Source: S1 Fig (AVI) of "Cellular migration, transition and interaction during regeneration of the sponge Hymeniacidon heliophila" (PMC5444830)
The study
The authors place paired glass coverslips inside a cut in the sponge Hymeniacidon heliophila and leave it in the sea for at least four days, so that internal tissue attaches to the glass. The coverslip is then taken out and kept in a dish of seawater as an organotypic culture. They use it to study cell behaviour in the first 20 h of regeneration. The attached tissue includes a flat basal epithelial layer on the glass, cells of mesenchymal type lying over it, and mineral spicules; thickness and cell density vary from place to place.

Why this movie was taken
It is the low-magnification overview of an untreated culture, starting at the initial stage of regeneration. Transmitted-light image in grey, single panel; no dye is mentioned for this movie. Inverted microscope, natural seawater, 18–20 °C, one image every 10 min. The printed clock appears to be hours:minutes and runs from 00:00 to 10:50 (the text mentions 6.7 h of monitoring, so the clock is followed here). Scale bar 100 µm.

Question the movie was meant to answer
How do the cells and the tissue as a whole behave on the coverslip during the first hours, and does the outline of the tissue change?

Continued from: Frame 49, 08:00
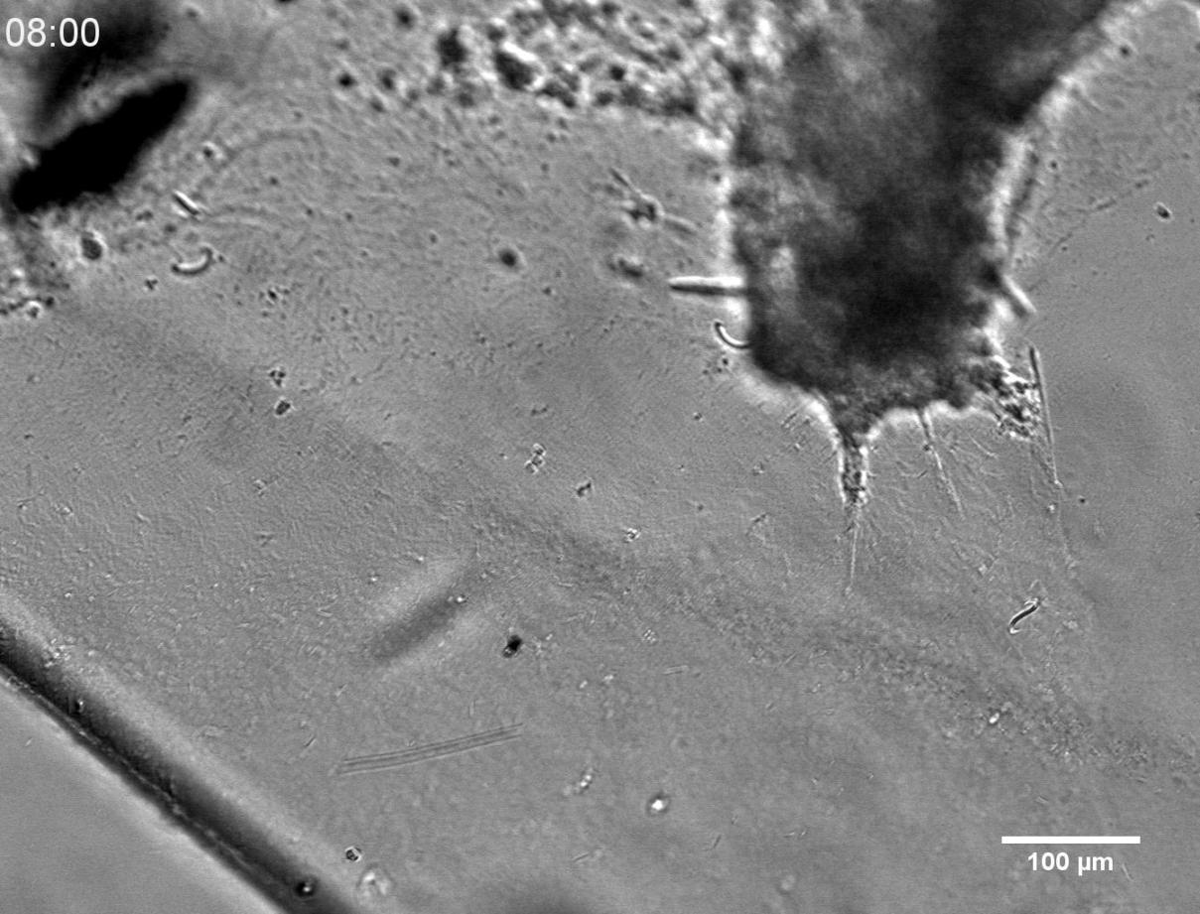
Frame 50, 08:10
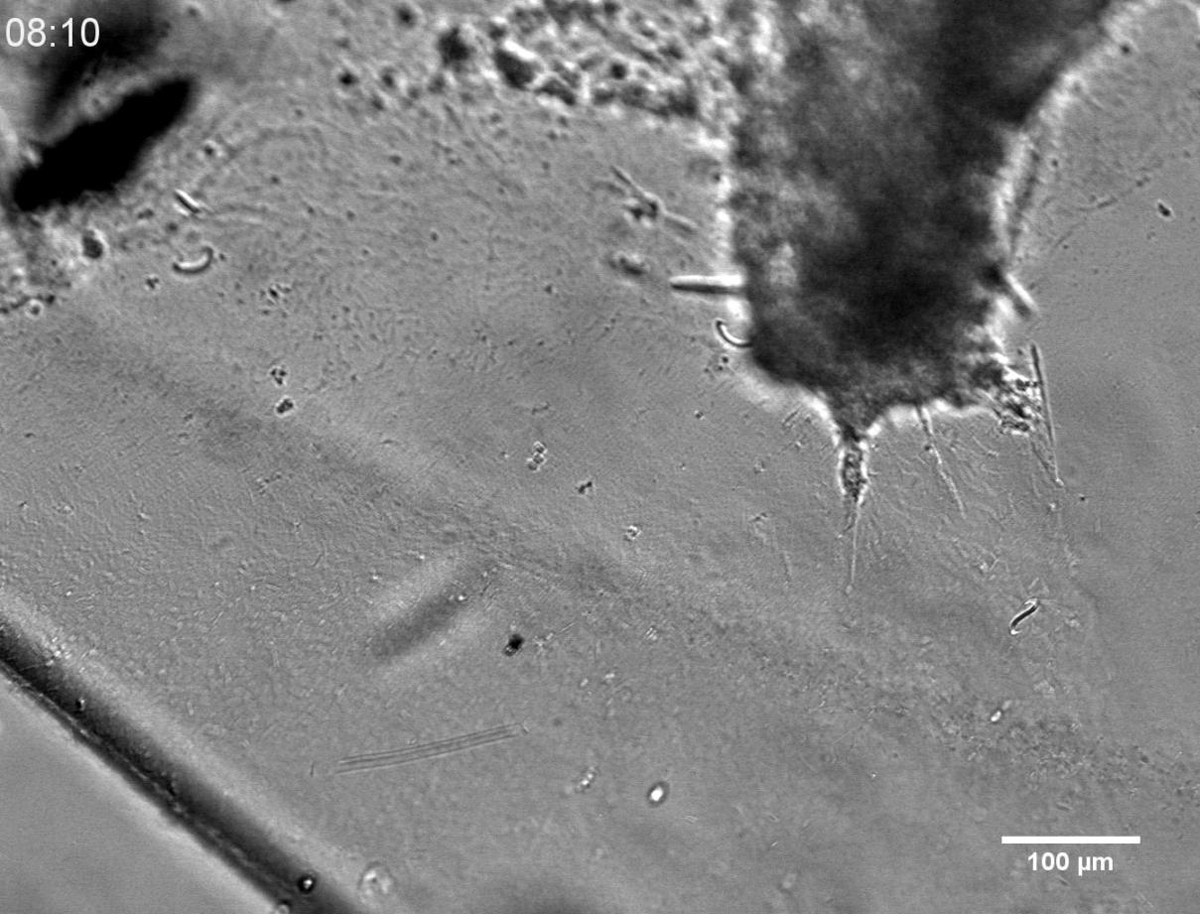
The fragment holds almost still over these ten minutes, with its contractile pull and its remaining adhesions close to balance. Its margins, embedded spicule and corner clump keep their positions relative to particles on the glass, and no anchor slips. Any continued compaction is too slow to measure over one interval, consistent with the slow phase described at 08:00.

The only hint of rearrangement is in the central foot, where the cells look slightly more bunched midway along the spike, with a narrower neck toward the body. The thread beyond keeps its far attachment. This could be the start of a passing cluster like the bead seen around 01:10, but the difference is small and needs later frames to confirm it.

Out on the glass, a faint granular line advances roughly 20 µm toward the coverslip's edge. It has swept past both sides of the body since about 05:10 as one long line, and the particles and fine surface texture it crosses stay in place. It is therefore probably a thin film or other object outside the focal plane rather than a migrating cell sheet, but the image cannot identify it.

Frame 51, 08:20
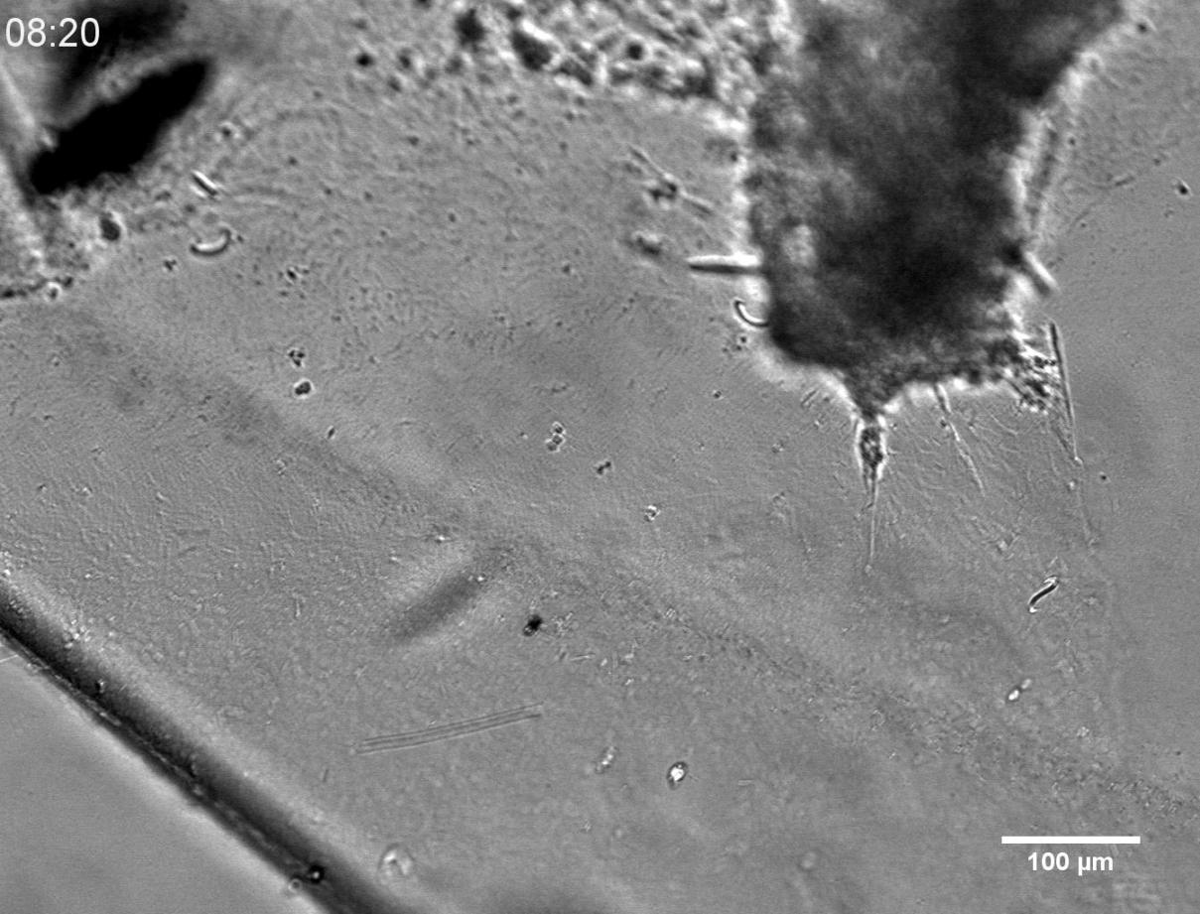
The fragment stays in near balance for a second interval: once the shared drift of the field is discounted, its flanks, embedded spicule and central foot hold their places relative to particles on the glass. Contractile pull and adhesion therefore still roughly match, and no anchor slips or fails. The blunt edge and corner clump may have drawn in by a few micrometres, but that is too close to the limit of measurement to count as renewed retreat.

The central foot supports the hint raised at 08:10. Its cells remain gathered in a compact swelling partway along the spike, now slightly more distinct, with a narrow neck toward the body and a thin, still-attached thread beyond. The cells are probably cohering and bunching along a loaded fibre, as in the earlier bead, although local contraction of the spike could give the same shape. The thread's fixed far end shows that this redistribution does not yet require detachment.

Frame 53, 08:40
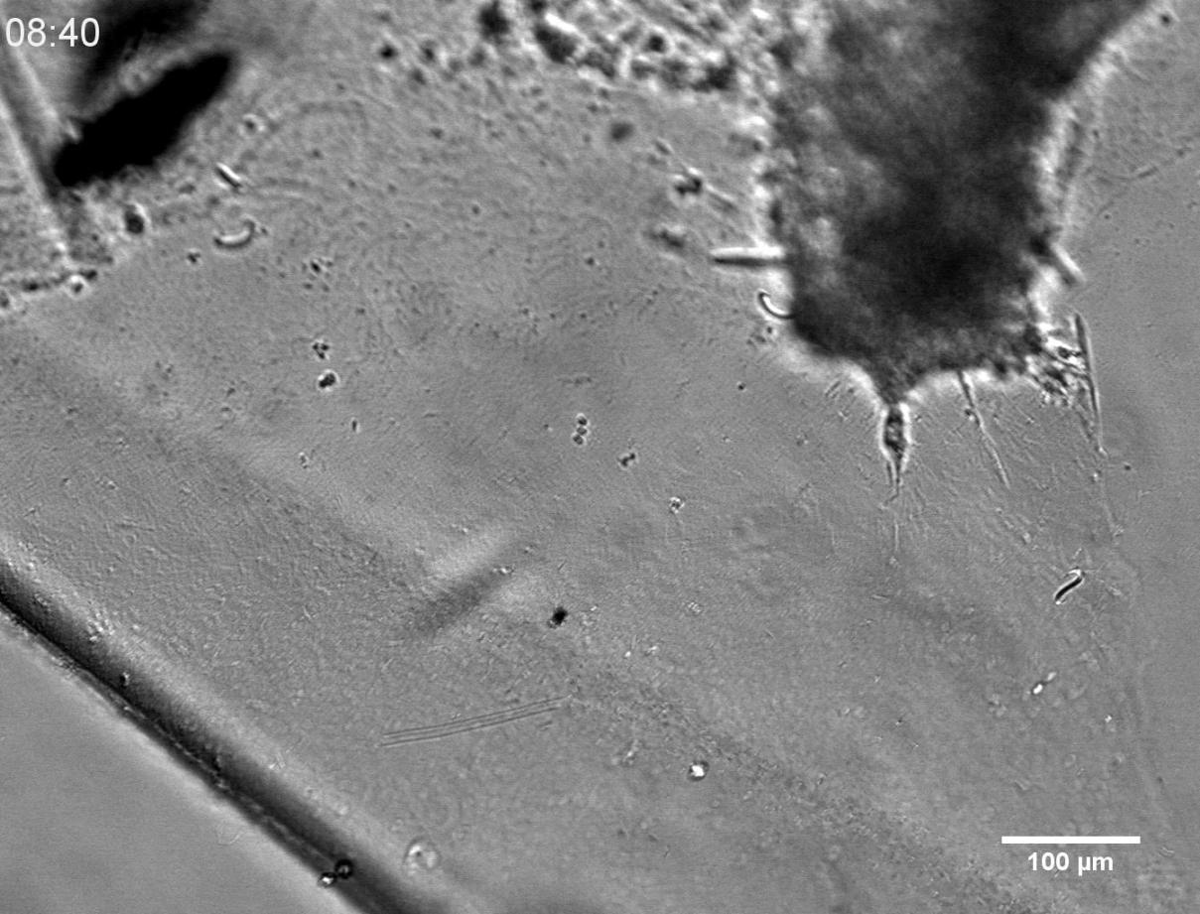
The fragment remains nearly balanced between contraction and adhesion for a further 20 minutes. After the whole field's drift is discounted, its flanks, embedded spicules and corner clump keep their places relative to particles on the glass; any shift of the blunt edge is only a few micrometres.

The central foot may be starting to lose its link to the thread. Its cells stay bunched in the compact swelling, which persists across several frames and looks slightly slimmer. Beyond it, the thread fades progressively, leaving two short prongs and a faint or broken stretch before its still-visible outer part. The neighbouring thin spike stays sharp, so focus alone is a less likely explanation. The matrix or retraction fibre is probably thinning or parting under load. However, the foot does not recoil, as the tongue did after 05:00, so either the link still holds or nearer adhesions now carry the tension.

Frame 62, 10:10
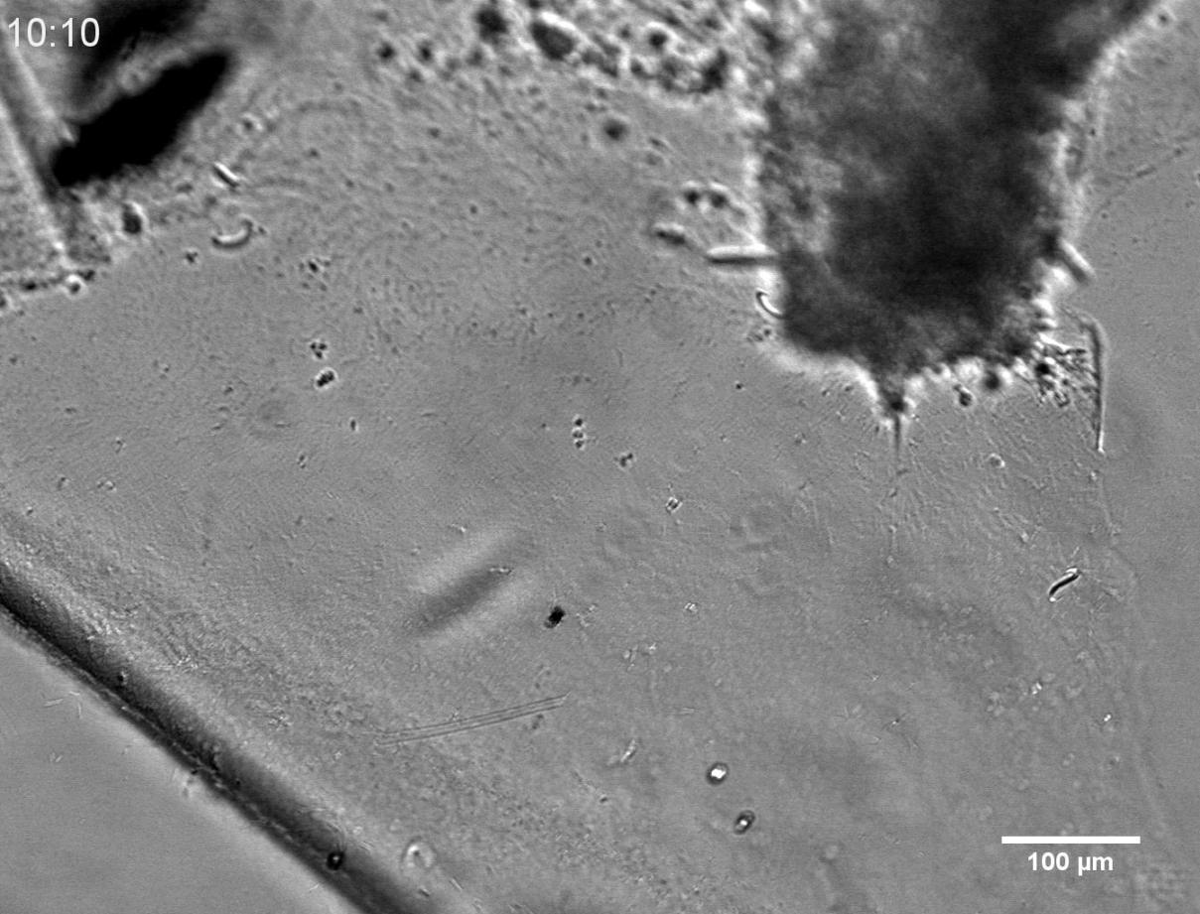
The fragment leaves its near-balance: it reclaims small extensions while its body broadens. The central foot's swelling slims from about 09:10 and moves back to the body by 10:00, withdrawing its cells by some 35 µm without an abrupt recoil. It proves another passing cluster. A sharp thread remains, with a faint outer stretch, so the parting suspected at 08:40 is not supported close to the foot. Cells probably draw in along a fibre that still holds.

The neighbouring thin spike instead fails: it is beaded near its base by 09:30 and gone by 10:00, leaving a rounded body near the margin and a speck by its former tip. Loss of tension would let such a process collapse into droplets or a rounded cell. Other rounded bodies bulge from the blunt edge. Beside the sparse flank, the knot of the forked strand separates into two rounded bodies, still joined to the tissue by a thread.

The blunt edge hardly retreats, but both flanks move outward, the opposite one carrying its embedded spicule about 8 µm. The body widens by 11-20 µm, so this is no longer sideways transport; rounding up, relaxation or inflow of cells from beyond the view could each do it. The corner structure called a stationary spicule also swings outward at its near end and looks bowed, so it may be a flexible strand.

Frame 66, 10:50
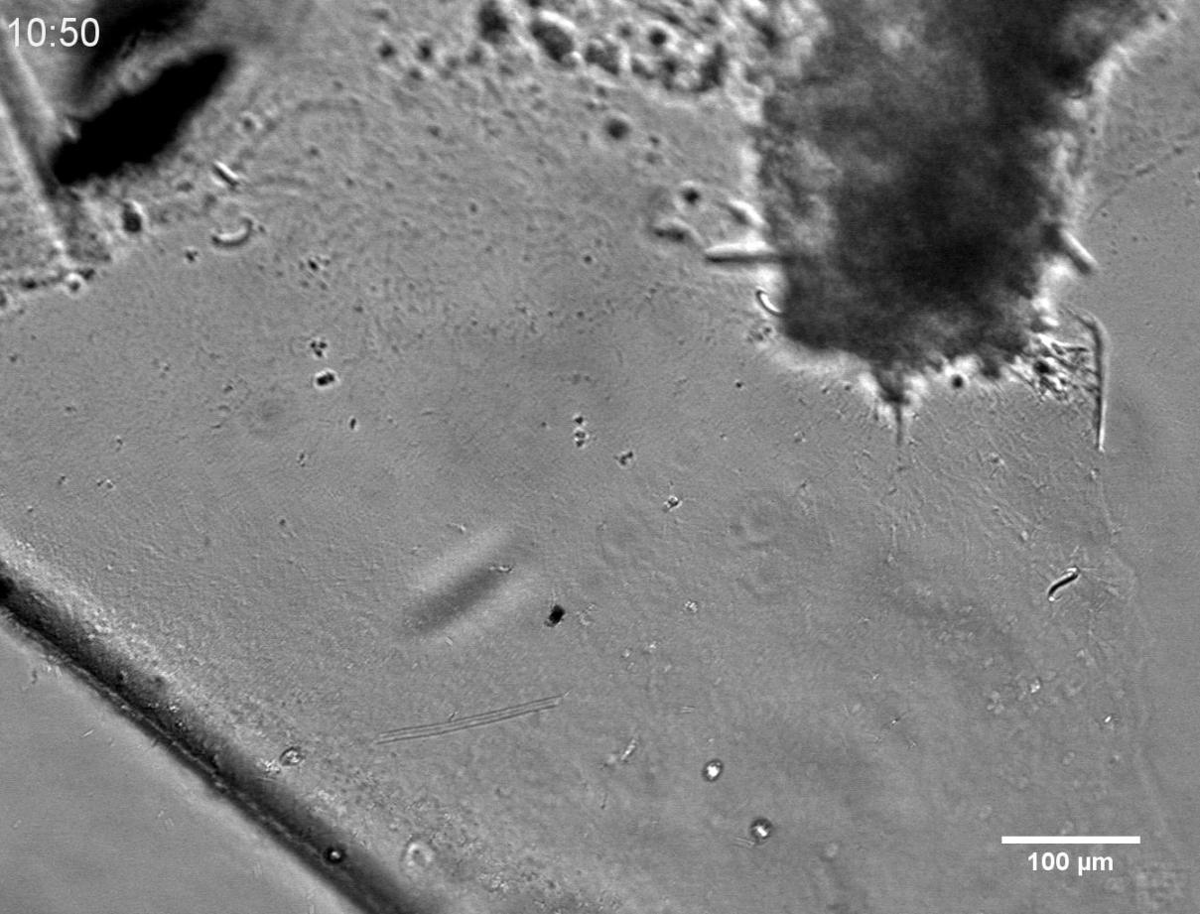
The fragment returns to slow change, finishing the clean-up of its edges without any abrupt release. Two rounded bodies bulged from the blunt edge at 10:10. One draws roughly 10-15 µm closer, and the other is no longer distinct, so rounded cells or process remnants are probably being pulled back or reabsorbed, though detachment of the second cannot be excluded. On the sparse flank, the inner of the two rounded bodies on the old forked strand travels about 20 µm along its thread into the margin, while the outer one stays put, so a surviving thread can still guide material home. The central foot ends as a short, broad-based point with small side spikes, and its sharp thread is slightly shorter, consistent with cells still drawing in.

The opposite flank keeps edging outward, carrying its spicule about 5 µm, while the spicule on the sparse flank holds its place. The widening seen at 10:10 therefore slows but does not reverse.

Small rods and particles that come, go or move near the coverslip edge are probably seawater microbes or debris, not migrating sponge cells.

Overall, this untreated fragment first contracted, its outline withdrawing through successive losses of anchorage; the compact body then broadened by up to about 25 µm after 08:00, with no thin spreading sheet visible at its edge.

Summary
A sponge fragment without nerves or muscle repairs itself through the balance between cell contraction, cell movement and grip on the matrix. The basal epithelium and its matrix probably transmit actomyosin tension to a few anchors, while mesenchymal cells rearrange above; in a freshwater sponge, pinacocytes do contract with bundles of actin and myosin (PMC9287330). From 00:00 to 02:40, the fragment's free margins began to retreat and its tapered end was drawn into a strand. On its sparse flank, cells gathered around a widening clear patch, leaving a narrow bridge. Anchors then gave way one by one: the strand's tip slipped at 02:50-03:10, the bridge was reeled in by 05:20 and its remnant absorbed by about 06:00, and the strand lost its distal hold between 05:40 and 05:50. By 06:30 the body was a compact, dark block, probably several cells deep, although focus contributes to the darkness. Its outline was nearly still from 08:00 to 08:40. The fragment then withdrew its last small extensions while its body slowly widened until 10:50; some cells remained outside the block on the upper sparse flank.

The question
The movie clearly shows that the outline changes, mainly by retraction and compaction. Relative to debris on the glass, the pointed end withdraws by roughly 200 µm and the sparse flank by up to about 300 µm (compare 00:00, 02:40, 06:30 and 10:50). Most of this happens by 06:30. Retraction is not the whole story: the margin opposite the sparse flank retreats by up to about 40 µm until 05:00, then moves steadily out again, reaching its starting line in places by 10:50. Until 08:00 this is mostly sideways movement of the body, but afterwards both flanks move out and the body widens from about 200 to 223 µm near the top of the view, less toward the blunt end. No thin sheet leads this, so rounding, relaxation or inflow from outside the view fits better than crawling spread.

Cell behaviour is answered only partly. Cells rearrange, align, cluster and withdraw together, but the crowded interior hides individual paths. Explants of this species are reported to draw most of their cells collectively into dense clusters within the first day (PMC13582140), so crawling toward the body is a real alternative to contraction. Without labels or force measurements, the movie cannot separate them, and one culture cannot show how typical this is.

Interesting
First, the tissue opens a clear patch, gathers cells around it and breaks into cords (01:10-05:00). This resembles the active dewetting described in other epithelia, where cohesion and contractility win over adhesion to the matrix (PMC11378474). The pattern is clear but the mechanism is a guess. Myosin inhibition, laser cuts and coatings of graded adhesiveness could test it.

Second, cells form temporary swellings along narrow extensions, at 01:10-01:40 and from 08:10 to about 10:00, and a knot on the forked strand splits after 08:40 into two rounded bodies, one of which returns to the tissue by 10:50. Cohesion, local contraction or traffic jams of crawling cells could produce them. I am fairly sure they are transient, but unsure why. Sparse cell labelling with faster imaging, with and without myosin inhibition, would help distinguish these causes.

Third, retreating tissue leaves threads and faint traces of its former edge on the glass, some still visible at 10:50. If these are matrix, they could guide later spreading; if membrane-bound, they are retraction fibres. I am confident that material remains, but not of its identity. A separate faint line sweeps from beside the body to the coverslip's edge between about 05:10 and 10:50; it may be a film outside the focal plane and should not be counted as cell spreading. Collagen and membrane stains, then reseeding cells onto the tracks, could test both composition and guidance.

